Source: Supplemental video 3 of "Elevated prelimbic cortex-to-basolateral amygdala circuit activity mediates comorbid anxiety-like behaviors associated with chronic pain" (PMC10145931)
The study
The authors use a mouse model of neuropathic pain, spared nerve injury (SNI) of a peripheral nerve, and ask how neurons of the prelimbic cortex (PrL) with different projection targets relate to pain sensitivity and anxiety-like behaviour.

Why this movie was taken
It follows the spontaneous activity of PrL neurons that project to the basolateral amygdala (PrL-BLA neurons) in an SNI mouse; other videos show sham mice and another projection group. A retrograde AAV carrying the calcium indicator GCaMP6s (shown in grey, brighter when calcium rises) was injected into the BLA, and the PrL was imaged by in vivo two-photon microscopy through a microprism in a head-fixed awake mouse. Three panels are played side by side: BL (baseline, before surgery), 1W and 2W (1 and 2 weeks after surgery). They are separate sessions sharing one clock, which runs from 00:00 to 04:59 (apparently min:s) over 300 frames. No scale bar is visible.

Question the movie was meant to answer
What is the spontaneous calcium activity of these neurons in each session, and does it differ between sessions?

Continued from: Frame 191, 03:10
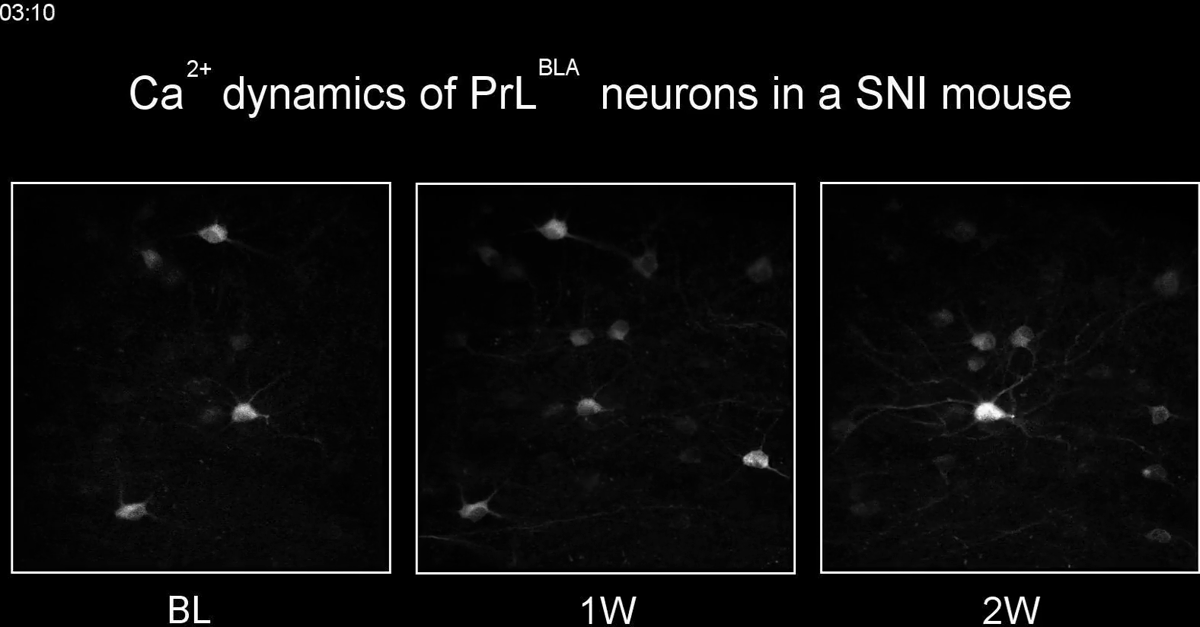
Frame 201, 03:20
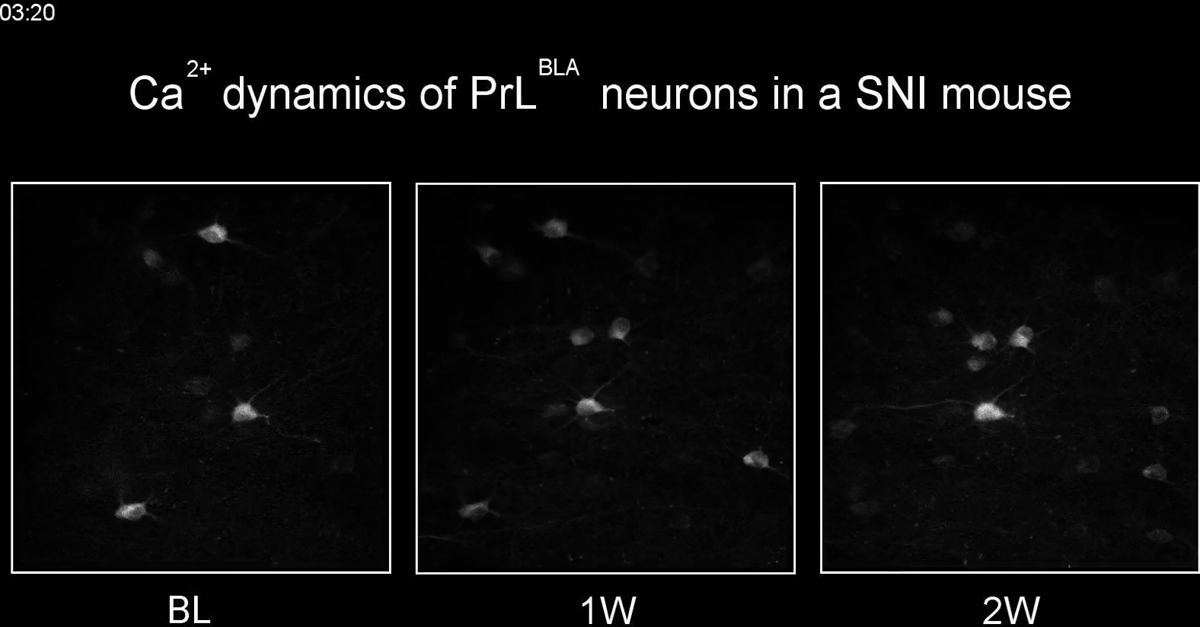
The central PrL-BLA neuron at 2 weeks comes down from its strong bout. Its far-reaching dendrites fade by 03:12 and its soma is dimmer by 03:15, as expected when bursting slows and calcium is cleared. It rebrightens at 03:17 with a main branch and again, more strongly and with finer branches, at 03:19, so smaller bursts probably followed. The somata just above stay sharp throughout. The lowest edge cell flares with its process only at 03:11–03:12, consistent with a brief burst. Another edge soma rises and falls with the central neuron, bright around 03:12, nearly lost by 03:15 and bright again at 03:19, so the two may share an input. A long process appears only at 03:18, however, so local plane shifts may still contribute at that side.

At 1 week, the topmost neuron dims by 03:15 and stays low, the central neuron falls to its dimmest around 03:16 and only partly recovers by 03:20, and the lower edge neuron has a second peak at 03:18, then fades. Faint cells near the top become clearer meanwhile, so some plane shift probably adds to the two fades.

At baseline, the central neuron doubles between 03:14 and 03:16 and its dendrites become visible, a burst-like event before injury; the other main neurons change less.

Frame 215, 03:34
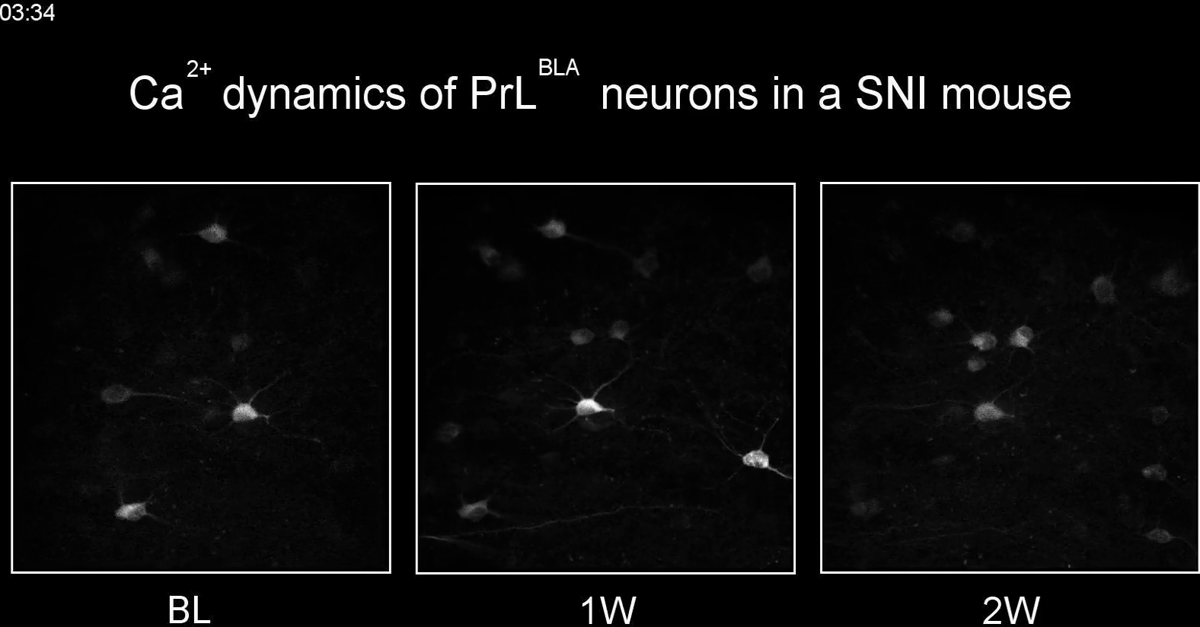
The PrL-BLA neurons at 1 week produce two of the clearest bursts so far, several seconds apart. The central neuron brightens by 03:27 with fine dendrites on all sides, loses about 40% of its signal by 03:31 and is high again by 03:34, as expected if one burst is followed by a pause and renewed firing. The lower edge neuron, dimming until about 03:29, rises once at 03:31 and then jumps threefold at 03:34 as its branching dendrites light up. The central neuron changes little at that jump and the middle pair stays sharp, so widespread dendritic calcium entry is more likely than plane movement. A long process and an edge soma appear earlier, around 03:25, as a faint cell beside the central neuron vanishes, which suggests a small shift then.

At 2 weeks, the central neuron falls to about half by 03:33 while the group above it stays sharp, consistent with calcium clearance. An upper cell with a long process emerges from about 03:28, from activity or tilt. The lowest edge cell flares at 03:21–03:23 and 03:29, probably as repeated short bursts.

At baseline, a soma with a process emerges from about 03:25 and is clearest at 03:34, as the upper neuron dims; activity or tilt could explain this.

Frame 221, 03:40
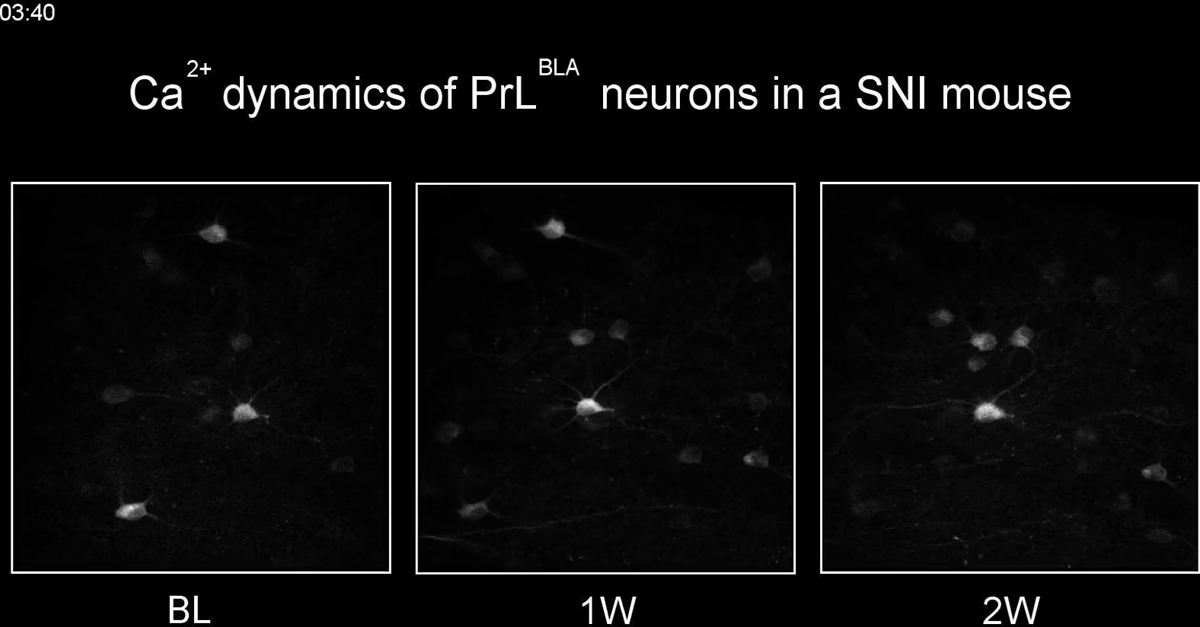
The lower edge PrL-BLA neuron at 1 week ends its burst. Its soma is still bright at 03:35, but its dendrites are nearly gone by 03:36 and the soma settles to a low, steady level by 03:37. Because the soma stays sharp while the middle pair and central neuron hold their signal, this fits calcium clearance after firing stops, on the timescale expected of GCaMP6s. The cell beside it then appears at 03:38 with a dark nucleus and a process, and fades by 03:40. A brief burst is plausible, but a faint soma emerges above at the same moment, so a local plane shift may contribute. A dim baseline soma at 03:40 lies at a matching position relative to the central neuron, so it may be the same cell.

At 2 weeks, the central neuron climbs unevenly, then brightens clearly at 03:39–03:40 with long dendrites while the group above holds, probably another bout.

At baseline, the lower neuron brightens modestly by 03:40, and the soma with the process dims.

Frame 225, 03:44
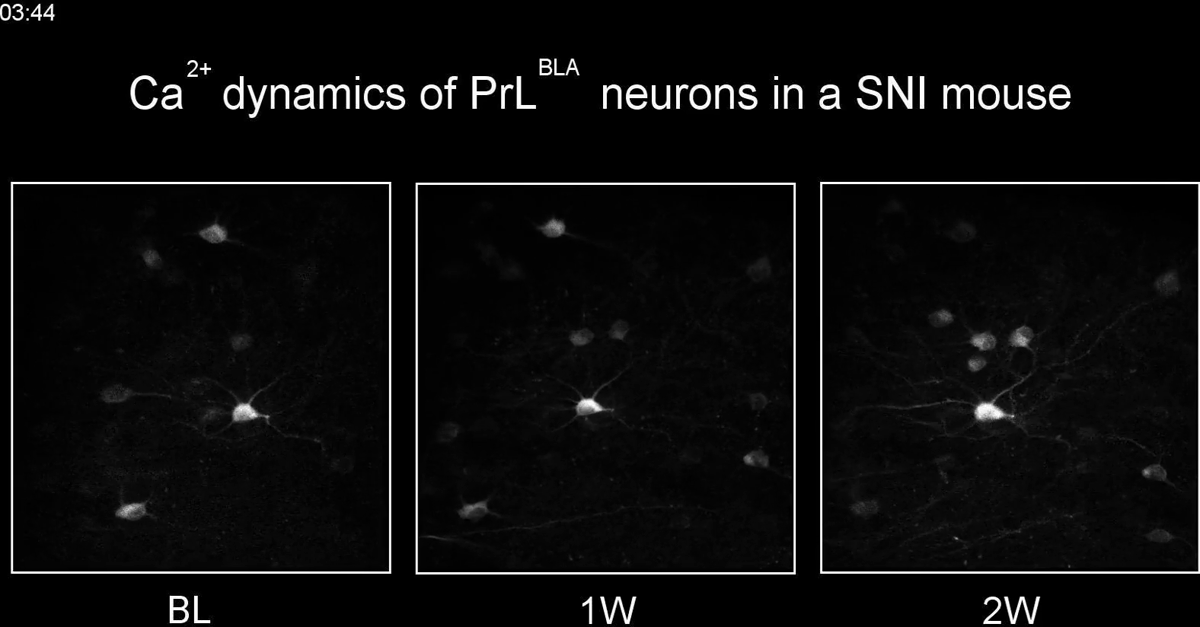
The central PrL-BLA neuron at 2 weeks fires one of its strongest bursts so far, after a brief lull. Its soma and dendrites fade by 03:42, so the bout at about 03:40 was short. By 03:43 the soma jumps and thin branches light up all around it, and by 03:44 it is brighter still, nearly twice its level at 03:42, with one long branch traceable toward the upper edge. The group just above stays sharp, so a focus shift cannot easily explain the jump. Backpropagating spikes, perhaps with dendritic calcium spikes, probably carry the calcium rise far from the soma. The lower edge neuron does the opposite, peaking with its process at 03:42 and then dimming, while the upper and lowest edge cells emerge; there, slight tilt could add to real activity.

At baseline, the central neuron brightens with its dendrites at 03:42 and again at 03:44, a smaller version of the same behaviour, as a faint upper cell appears and the lower neuron dims. At 1 week, the central neuron stays bright, while the lower edge neuron doubles briefly at 03:41–03:42 and eases down.

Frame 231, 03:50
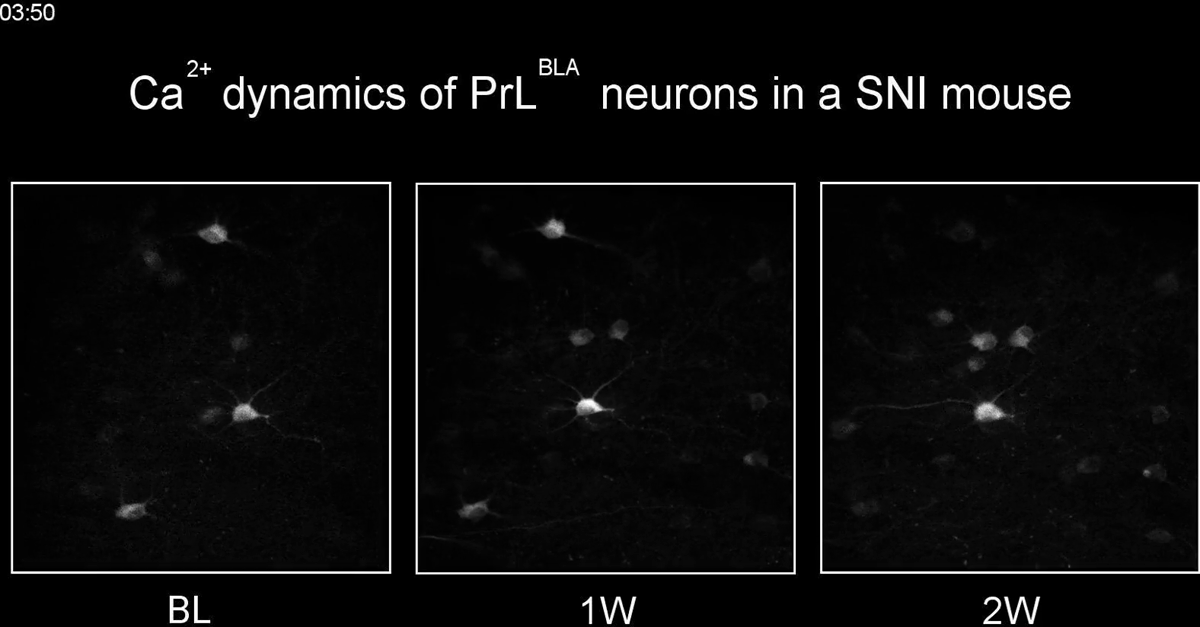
The central PrL-BLA neuron at 2 weeks winds down from its strong burst in steps. Its far-reaching dendrites weaken by 03:47, partly return at 03:48, and are mostly gone by 03:50, leaving a dimmer soma and one main branch. A smaller burst during calcium clearance would explain this. However, faint somata emerge at both edges by 03:50 as other edge cells dim, so some plane shift probably adds to the final fade.

At baseline, the central neuron's smaller event also subsides: its dendrites fade by 03:48, then return modestly by 03:50. The soma with a process beside it is nearly lost by 03:47, while the upper neuron stays steady. A short bout ending is plausible, though local tilt could also hide that cell.

At 1 week, the central neuron brightens at 03:47 with dendrites on all sides, then eases. The lower edge neuron and long process fade at that moment and return, so movement may have sharpened the apparent burst.

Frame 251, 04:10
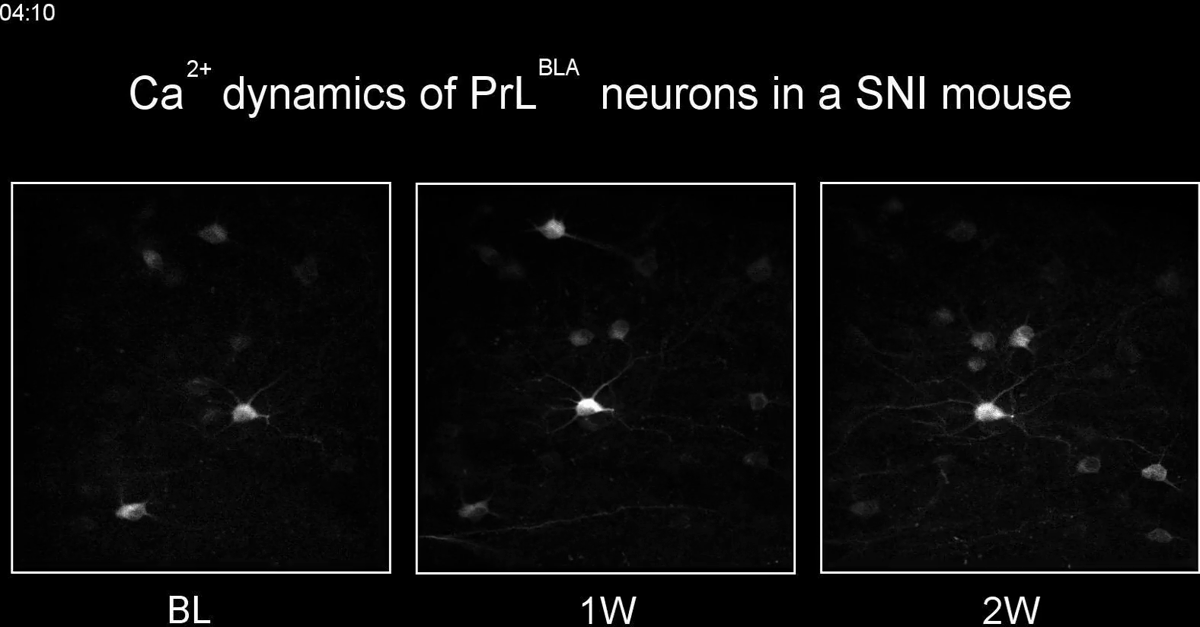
The central PrL-BLA neuron at 2 weeks fires small bouts from a moderate level, falls quiet, then begins another strong bout. Its soma and branches flare at 03:54 and again, with fine dendrites, around 04:02. By 04:05–04:06 it has lost half its signal and nearly all its dendrites, as expected when firing pauses. Side branches return by 04:07, and by 04:10 fine dendrites spread all around a soma twice as bright, consistent with renewed bursting and dendritic calcium entry. The group above stays sharp throughout, arguing against a general gain in focus. However, an upper cell with a long process and the lowest edge cell are clear just as the central neuron is dim, around 04:05–04:07, and separate processes low in the field are visible at 04:10, so some tilt may be mixed with bursts there. The lower edge neuron peaks modestly around 03:57, is dim by 04:03 and bright with a process at 04:10.

At baseline, the upper neuron fades gradually to about half while the lower one stays bright; a bout ending is plausible, but faint new somata allow some plane shift.

At 1 week, the central neuron remains bright, its dendrites extending further by 04:10.

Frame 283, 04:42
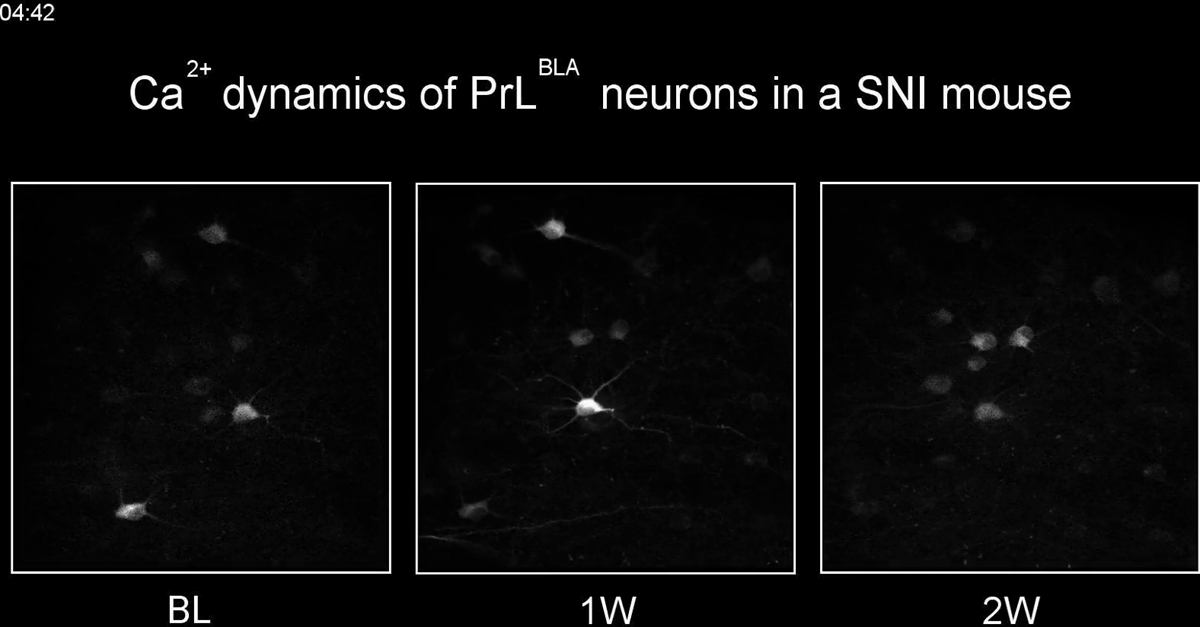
The central PrL-BLA neuron at 2 weeks ends one bout, fires another and then falls quiet. It peaks around 04:12, its finer dendrites fade by 04:15, and the soma stays moderately bright to 04:21, probably because firing continues at a lower rate. The soma dims by 04:26, then brightens strongly by 04:31 with branches spreading on both sides. By 04:42 it is in one of its dimmest states so far, without clear dendrites. The group above stays sharp, so burst firing followed by calcium clearance is the likeliest account. However, a faint soma beside the cell emerges at about 04:30 and persists, so a small tilt could deepen the final fade. The lower edge neuron weakens by 04:15, flares again within a second at 04:16 with its process, as a short burst would, and is almost lost by 04:30, while other edge somata come and go, so its final decline remains ambiguous.

At 1 week, the central neuron stays bright apart from a brief dip around 04:17–04:18, its dendrites weakening around 04:37 and returning by 04:42. At baseline, the upper neuron rises by about two thirds between 04:21 and 04:23, holds until about 04:27 and falls back by 04:30, a slow bout, while the lower one stays bright.

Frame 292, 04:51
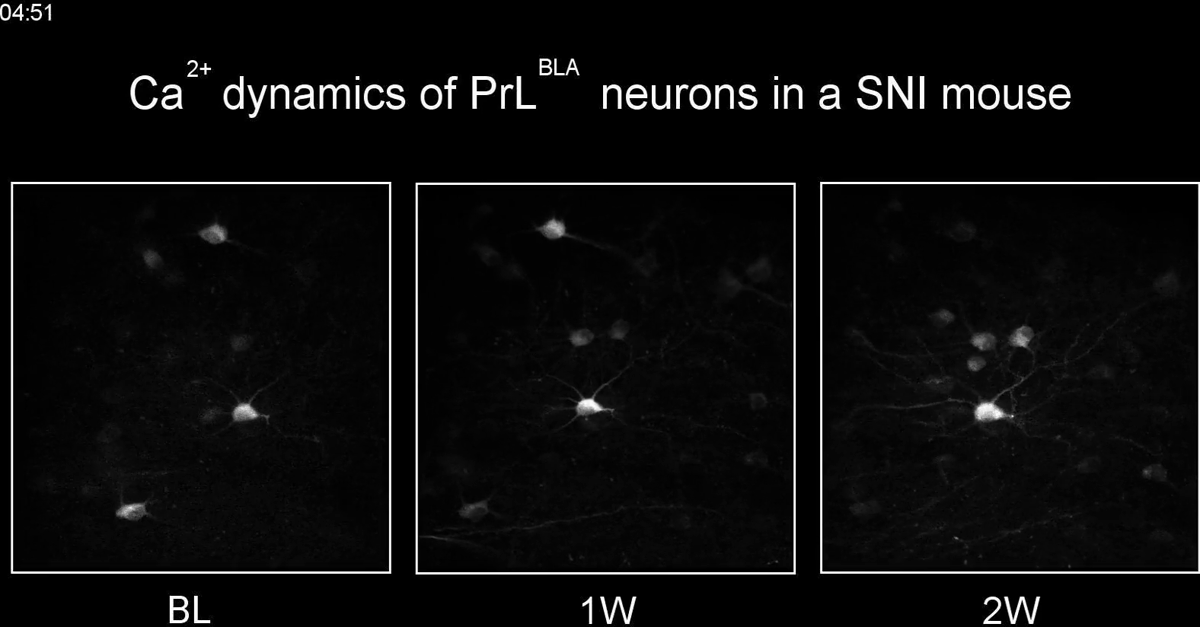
The central PrL-BLA neuron at 2 weeks leaves its quiet state and fires two strong bouts about 5 s apart. It is still dim at 04:44, rises at 04:45 and by 04:46 is bright, with dendrites spread widely. The finer branches are mostly lost by 04:48 and the soma dims further by 04:50, as expected when bursting pauses and calcium is cleared. Soma and dendrites then flare again by 04:51, a rise within about a second. Much of the same arbor lights up both times while the group above stays sharp, which fits spikes repeatedly invading the dendrites. The faint soma beside the cell is still visible during the 04:46 burst, so tilt matters less to the 04:42 fade than I suggested.

A soma with a dark nucleus appears near the edge only around 04:50; a brief burst or a plane shift could explain it.

At baseline, the central and upper neurons brighten modestly as the lower one dims. At 1 week, the central neuron stays bright but eases by 04:51, when new edge structures suggest some movement.

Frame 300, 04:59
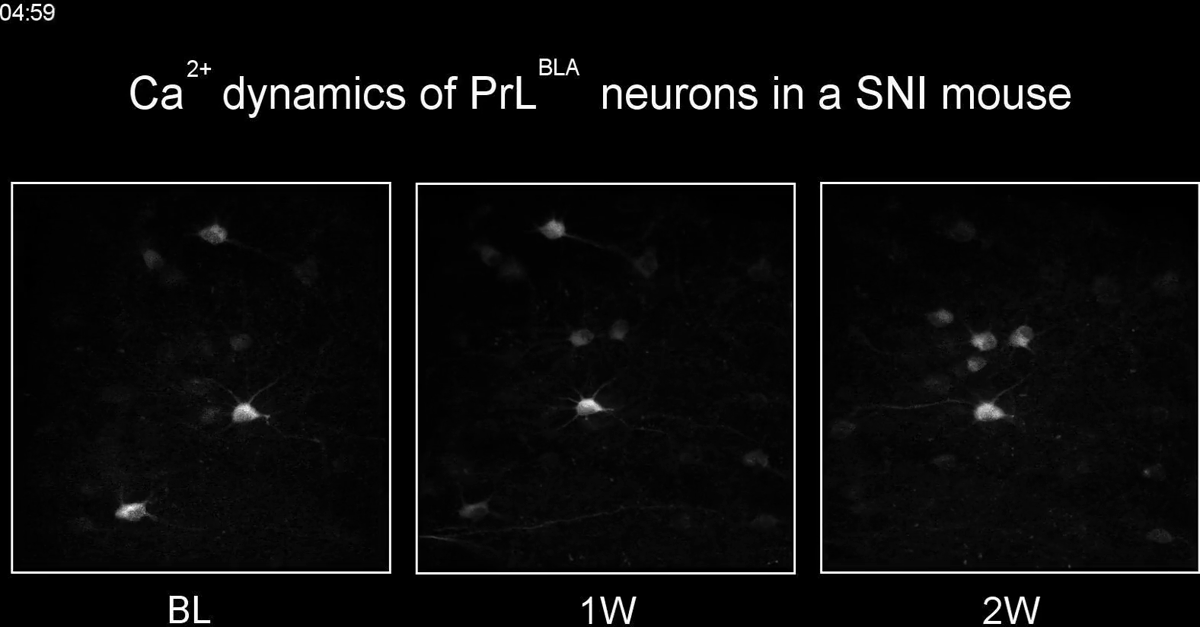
The central PrL-BLA neuron at 2 weeks comes off its second strong burst in steps. Its wide dendritic arbor is still lit at 04:52 but mostly lost by 04:54. Soma and main branches rebrighten at 04:55, probably with a smaller burst, then ease until two main branches remain at 04:59. The group above stays sharp, so calcium clearance is likely. The lower edge neuron shrinks to a bright spot as other edge somata emerge, so its fade remains ambiguous.

At 1 week, the central neuron is bright around 04:55–04:57 and clearly dimmer by 04:59; a soma with a dark nucleus appears only around 04:56, above the lower neuron and on the side of the central cell away from the lower edge neuron, from a brief burst or plane shift. At baseline, the lower neuron brightens modestly.

Over five minutes, the central neuron shows its largest repeated transients at 2 weeks, long-held signal at 1 week, where its soma is often at the display limit, and smaller but repeated transients at baseline. Its dendrites rise and fall with its soma in every session while most other cells do not, so these changes are mainly calcium rather than focus. This suggests increased activity after injury, but one mouse, tissue movement and no sham panel here leave it unproven.

